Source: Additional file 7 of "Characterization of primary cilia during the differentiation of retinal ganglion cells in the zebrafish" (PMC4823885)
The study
The authors examine primary cilia in the early zebrafish retina and use morpholinos (MOs) against two cilia genes, elipsa and ift88, to ask whether cilia matter for the development of retinal ganglion cells (RGCs). Blastula-stage transplants between embryos test whether effects belong to the cells themselves or to their surroundings.

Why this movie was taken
It is a control for the transplants. Donor cells come from atoh7:gap-RFP embryos injected with a standard control MO (12 ng); the host is an uninjected atoh7:gap-GFP embryo. Both reporters are membrane-targeted and driven by atoh7, which is active in progenitors in their last cell cycle and in RGC neuroblasts. Donor cells are magenta, host cells green. Single panel of living, anaesthetised retina, apical at the top, basal at the bottom; maximum intensity projection of a confocal stack. Filming began at around 30 h post-fertilization; stacks were taken every 10 or 15 min. The printed clock (hrs:min) runs from 00:00 to 14:00. No scale bar is visible in the frames seen.

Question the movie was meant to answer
How do control-injected donor cells behave over time in an untreated retina, compared with the host cells around them?

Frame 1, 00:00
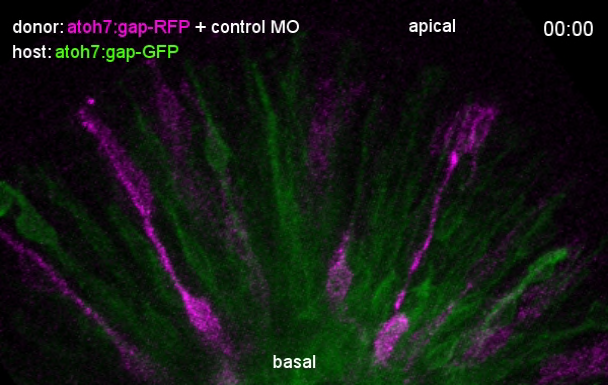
This is the embryonic retina as it makes its first neurons, the retinal ganglion cells (RGCs). At this stage it is a neuroepithelium of elongated cells spanning from apical to basal surface. From other work, progenitors divide apically and switch on atoh7 around their last cycle; newborn RGCs then move their somata basally while keeping an apical process, and the axon leaves the basal side of the soma as that process detaches (PMC3087191). The primary cilium sits at the apical process tip, which is why cilia loss might disturb this sequence. Here donor cells carry only control MO, so the movie tests whether injection and transplantation themselves alter it.

The retina is already producing RGCs. Two bright donor cells have basal somata, each drawn out into a long process toward the apical side, the typical form of an RGC that has translocated but not detached. One process bears swellings and meets a tuft of donor membrane, which may belong to other cells overlapping in the projection. A third donor soma lies slightly farther from the basal surface. It keeps only a short apical taper and sends a thin, curved process from its basal end along the basal margin, very probably an axon. Fainter donor profiles sit apically, perhaps younger cells. Host cells form a dense array of radial processes with somata at several depths, so donor and host share the same architecture.

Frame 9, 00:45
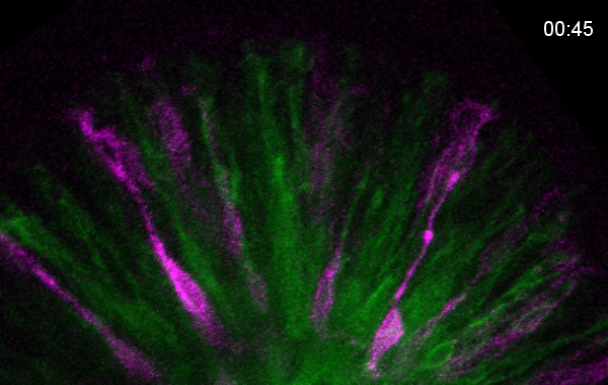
The donor RGC neuroblasts stay in the translocated-but-attached phase: two keep their somata near the basal surface, and neither soma returns apically. The first draws out into a spindle along its apical process, while the second tapers basally, perhaps early axon formation. The third donor cell, whose soma lies a little farther from the basal surface, is ahead of them. Its thin basal process bends and runs along the basal margin to the foot of the second neuroblast in every time point, as a young RGC axon would, while its soma narrows and still keeps a short apical taper. Axon growth therefore begins before the apical side is fully released in this cell. Bead-like swellings along the second neuroblast's apical process shift and change between time points, probably membrane or cytoplasm moving within a thin, still-attached process rather than completed retraction.

Above both attached neuroblasts, broader donor profiles with darker centres now resemble apical cell bodies, and the one over the beaded process extends basally. The thick apical part of the first neuroblast's process, which I read as one cell, therefore probably includes a second, overlapping cell.

Rounded host profiles at the apical margin could be cells preparing to divide, but no division is resolved. So far, donor and host cells behave similarly.

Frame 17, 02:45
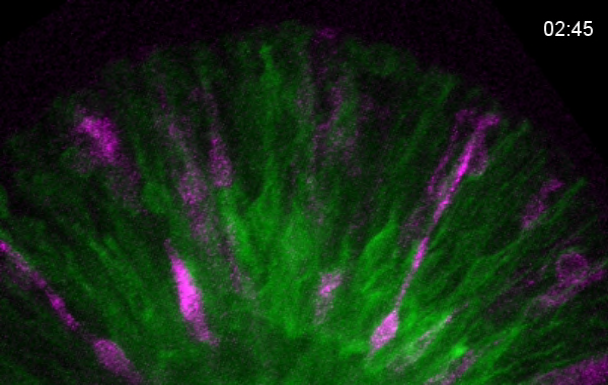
Control donor RGCs now let go of the apical side one after another. The first neuroblast's process still met the apical donor cell at 01:45, had a free, blunt tip at 02:00, and is a short taper by 02:45, while the soma stays basal, probably by cytoskeletal contraction and membrane resorption. Detachment itself was hidden by the overlapping cell and could predate 02:00. The axon-bearing donor cell loses its apical taper and is blunt by 01:45. A dimmer donor cell beside the second neuroblast has a long thin process at 01:15 and only a short one with a hooked tip at 01:30. The second neuroblast remains attached; its beads give way to a smoother process, so beading alone did not signal imminent retraction.

Other donor cells still cycle. The cell over the first neuroblast, now clearly separate from it, is a smooth sphere at the apical surface at 02:00 and 02:15 and irregular by 02:45. Farther toward the flank, a donor spindle climbs to the surface, is spherical at 02:00, and lengthens basally again by 02:30. Both fit apical mitosis, although paired daughters are not resolved.

Host reporter also rises across the retina, probably as more progenitors activate atoh7 or accumulate GFP. Control donor cells thus detach asynchronously within host tissue.

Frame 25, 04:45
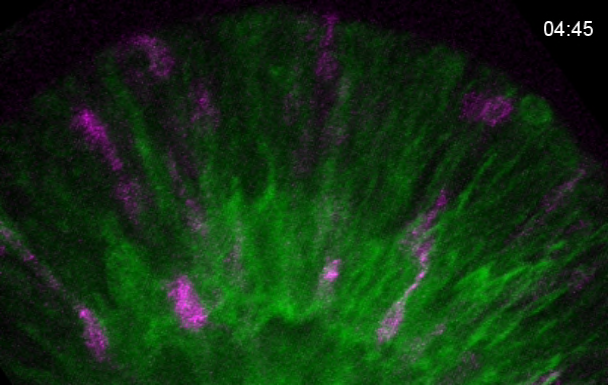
The second donor RGC neuroblast now withdraws its apical process. The process reached close to the apical surface at 02:45, but its bright tip ends near mid-retina by 03:15, and a bright swelling moves to about halfway along the remainder by 04:15 while the soma stays basal. Loss of apical anchorage followed by contraction and resorption probably drives this; a faint thread toward the surface at 04:00 to 04:30 makes the exact release uncertain. A dimmer donor cell slides basally along the process to mid-retina and overlaps its tip, so the tip and that cell's own apical taper can no longer be told apart.

The first neuroblast has become a compact basal soma. The neuroblast near the imaged edge keeps its apical process yet puts out a basal foot that turns along the basal margin at 03:15 and thins to a strand by 03:45, probably an axon. Axon growth therefore starts while this cell still keeps its long apical process.

Apically, two donor cell bodies climb toward the surface between 04:00 and 04:45, resembling pre-mitotic nuclear migration. Above the retracting process, two donor profiles lie side by side from 04:00, beside a rounded host cell; they could be daughters or neighbours. The cell that rounded up earlier now has a more basal donor profile below it, with the same uncertainty.

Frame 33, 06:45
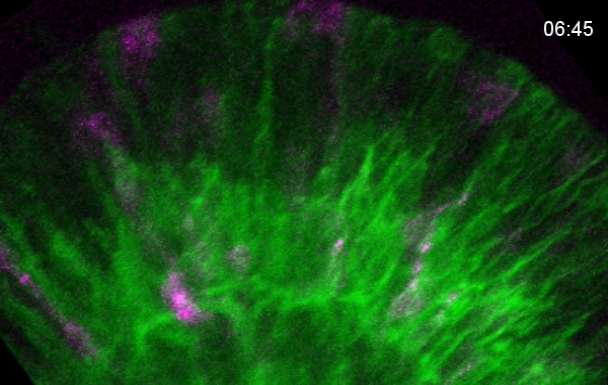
The host retina is building its RGC layer: host reporter becomes concentrated in the basal half above a dimmer apical zone, probably as more atoh7-expressing neurons gather basally. Part of the overall brightening arrives as one step at 06:00 that affects all depths, so the basal contrast tells more than the absolute level. Host label also sharpens along the basal margin, where RGC axons would be expected to run. Donor cells support that reading: the axon-bearing cell's basal process is clear again at 05:00, curving into this margin.

The second donor neuroblast keeps shortening. The bright swelling on its process is about 40% closer to the soma at 05:15 to 06:30 than at 04:30. Dimmer membrane reaches farther apically, but it merges with the neighbour that stays at mid-retina, so it may belong to that cell. The neuroblast near the imaged edge still keeps its apical process, so timing varies among control cells.

Apically, one climbing donor cell reaches the surface by 05:00 and stays there as a single rounded profile. The other arrives by 05:15, and a second, fainter donor profile moves up beside it by 06:00. These two could therefore be neighbours that both migrated apically, rather than daughters. The side-by-side donor profiles over the second neuroblast never separate clearly.

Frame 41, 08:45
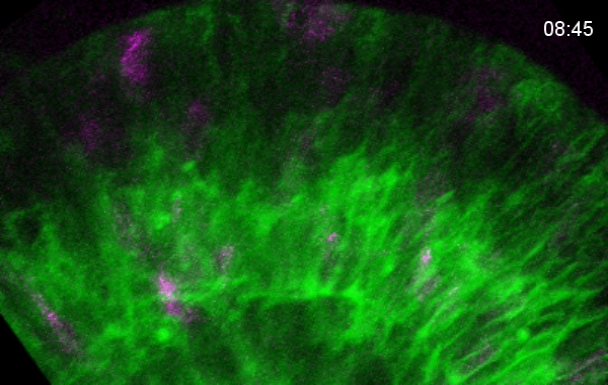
The second donor RGC neuroblast now completes most of its apical withdrawal. Its bright swelling moves onto the apical pole of the basal soma, about a third as far from the soma as at 04:30, and by 07:45 only a short, bright stub remains. Contraction and resorption probably gather the membrane there. At 06:45 to 07:00 a thin process, then an almost isolated bright piece, extends apically at an angle from the dimmer neighbour at mid-retina. That neighbour probably owns it, so it gives no good evidence that the neuroblast's own withdrawal paused or shed membrane. The neighbour itself stays separate and mid-retinal.

The neuroblast near the imaged edge may be following: its distal process fades by 08:45 and label concentrates nearer the soma, but it runs close to the limit of the field, so retraction is unproven. The first neuroblast remains basal. The axon-bearing donor cell keeps a small bright focus at the apical side of its soma.

Host label forms a deeper basal band under a dim apical zone, consistent with continuing neuron accumulation. Its sharp basal margin could include axons. Donor cells persist apically, one drawing out basally after sitting at the surface, so control donor tissue still holds cells at different stages.

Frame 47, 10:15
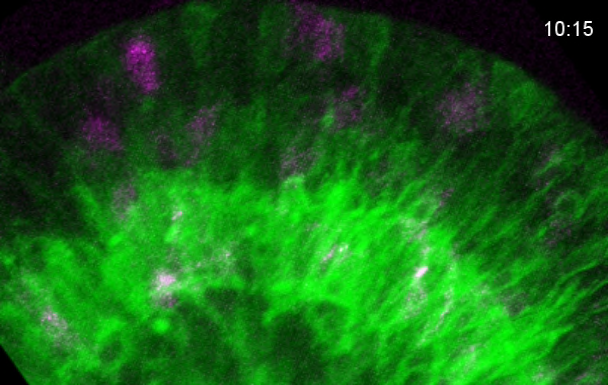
The retina is separating more clearly into tiers. Host GFP strengthens basally and the apical boundary of the RGC-rich band sharpens, which fits neurons packing together and accumulating reporter, although brighter membranes in existing cells would look similar. Above it a moderately labelled tier now stands out before the dim apical zone. It may be the forming inner nuclear layer, or processes still reaching through it.

The neuroblast near the imaged edge no longer shows its long apical process. Its label draws into a spindle and then a shorter basal body by 10:15, which strengthens the case for withdrawal, though rising host signal could hide a thin remnant. The first neuroblast rounds into a compact body.

The second neuroblast keeps a bright focus at the apical pole of its soma that swings and elongates. In the axon-bearing donor cell, the apical spot becomes a sideways streak by 10:00, then oblique by 10:15. These may be early dendrites exploring, but shifting process remnants are equally possible.

Apical donor cells do not join the RGC band. They remain as rounded or short columnar bodies, perhaps progenitors or later-born atoh7-lineage neurons; in other work this reporter also marks photoreceptor and horizontal cell precursors (PMC5249142).

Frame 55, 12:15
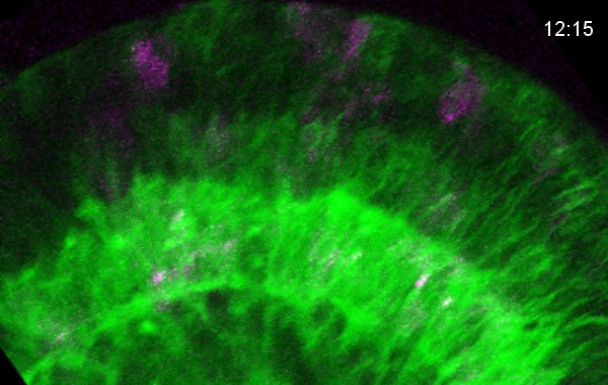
The RGC layer is consolidating. By 12:15 the host band has closed its earlier notch near the imaged edge, and a smooth bright rim follows its basal margin. Bundled RGC axons would be expected there, so this is probably the forming optic fibre layer, although piled-up basal membranes could look the same. The moderately labelled tier persists above the band. Toward the flank, host cells still show long radial processes, suggesting less mature tissue.

The first donor neuroblast loses its compact form after 10:30. Its membrane spreads, leaving a small focus, an upright spur and an oblique trail reaching sideways by 12:15. This may be early dendritic growth, but a neighbouring donor cell already lay along that path. The second neuroblast carries a bright stalk from its soma from 10:30 that forks at its apical end, while streaks in the axon-bearing cell lengthen, shrink and turn. An arbor is plausible, but overlapping donor cells prevent tracing the branches to one soma.

Apically, one broad donor profile becomes two-lobed by 11:30 and then resolves into two. Two donor profiles had already gathered at this place by 06:00, so these are probably neighbours separating; no mitotic rounding is clear. Control donor cells still occupy both layers alongside their hosts.

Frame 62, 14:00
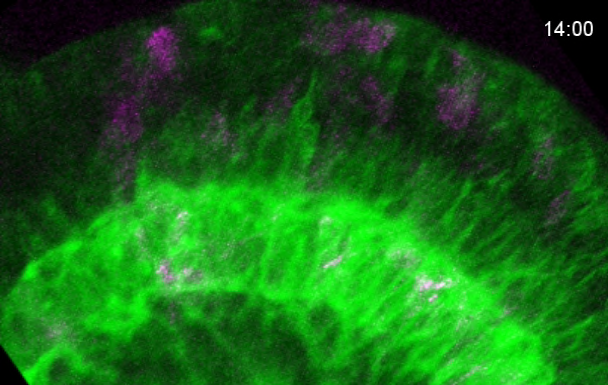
The host RGC layer finishes the movie with a more orderly apical border. Near the imaged edge, knob-tipped host protrusions at 12:15 progressively give way to a smooth, bright outline by 14:00. Late RGC processes withdrawing, or early dendritic membrane gathering where the inner plexiform layer will form, could explain this. Above the central part of the band, a moderately labelled tier and then a dim gap separate it from faint apical host cells, a pattern that resembles early lamination. Host cells toward the flank still extend long radial processes, so maturation remains uneven.

Donor cells within this layer keep remodelling. Separate spots and a side strand already flank the second neuroblast's bright apical focus at 12:15; by 13:30 the focus itself stretches sideways, and at 14:00 it forms a bright arm. A thin strand also leaves its basal end at 13:15, perhaps its axon. The first neuroblast's oblique trail dims around 12:45, and a longer strand is seen there at 14:00. Both fit dendritic branching, though overlapping membranes could mimic it.

Apically, a column of donor profiles reaching toward the RGC layer returns after donor and host label dip together near 12:30, so it need not be new growth. Overall, control donor cells reach the same layers as their hosts, with no obvious defect in this one retina.

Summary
Atoh7-expressing retinal cells span a neuroepithelium. Newborn retinal ganglion cells (RGCs) settle basally, keep an apical process for a while, grow an axon basally, and withdraw the apical process. At 00:00 two donor neuroblasts have basal somata and long apical processes, while a third already has an axon-like process curving along the basal margin. Withdrawal is staggered: a dimmer flank cell by 01:30, the axon-bearing cell by 01:45, and the first neuroblast between 02:00 and 02:45. The second retreats to about mid-retina by 03:15 and is reduced to a stub by 07:45. The neuroblast near the imaged edge probably withdraws its process by 10:15. Meanwhile at least two donor cells round up at the apical surface at 02:00, as in mitosis. From 06:45 to 14:00 host cells build a dense basal RGC band with a smooth basal rim, probably axons. A moderately labelled tier lies above it from about 10:15, then a dim zone, while the flank keeps radial processes. Other donor cells remain apical at 14:00.

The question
Control-injected donor cells behave like untreated atoh7 cells as far as I can follow them. They hold basal somata with attached apical processes (00:00, 02:45), put out axon-like basal processes (00:00, 03:15), withdraw apical processes at different times (01:30 to 10:15), and end among host cells in the RGC band (14:00). Another control transplant from this study (Additional file 6) shows the same order in one donor RGC: an axon along the basal margin, then loss of the apical process, then a bright focus at the apical side of the soma.

The movie answers the question partly. Withdrawal is followed in four donor cells. The comparison with hosts is mostly at tissue level, because densely labelled host cells cannot be tracked singly. Axons are seen only as short stretches, and dendrites and daughter cells are not resolved. One retina gives no rates, and the movie shows neither cilia nor the effect of losing them.

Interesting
1. Axon growth begins before the apical side is released. One donor cell has its axon-like process at 00:00 and loses its apical taper only by 01:45; the one near the imaged edge has a basal foot at 03:15 with a long apical process still present. I am fairly confident of the order but not of any causal link. Cutting the young axon with a laser and timing apical detachment would test whether one triggers the other.

2. Some atoh7 donor cells stay apical for many hours (06:45 to 14:00) while others are RGCs. In other work the sister of a new RGC is usually a progenitor that divides again (PMC3485567), and this reporter also marks photoreceptor and horizontal cell precursors (PMC5249142). Their persistence is fairly clear, their fate unknown. Photoconverting single cells, then staining for photoreceptor and RGC markers, would test this.

3. Bright membrane stays at the apical pole of RGC somata after withdrawal, and in the second neuroblast it is stretched sideways by 14:00. It might seed dendrites. The persistence is clear; the dendrite identity is not, because donor cells overlap. Sparser labelling with an F-actin or microtubule reporter at 1–2 min intervals would test this.

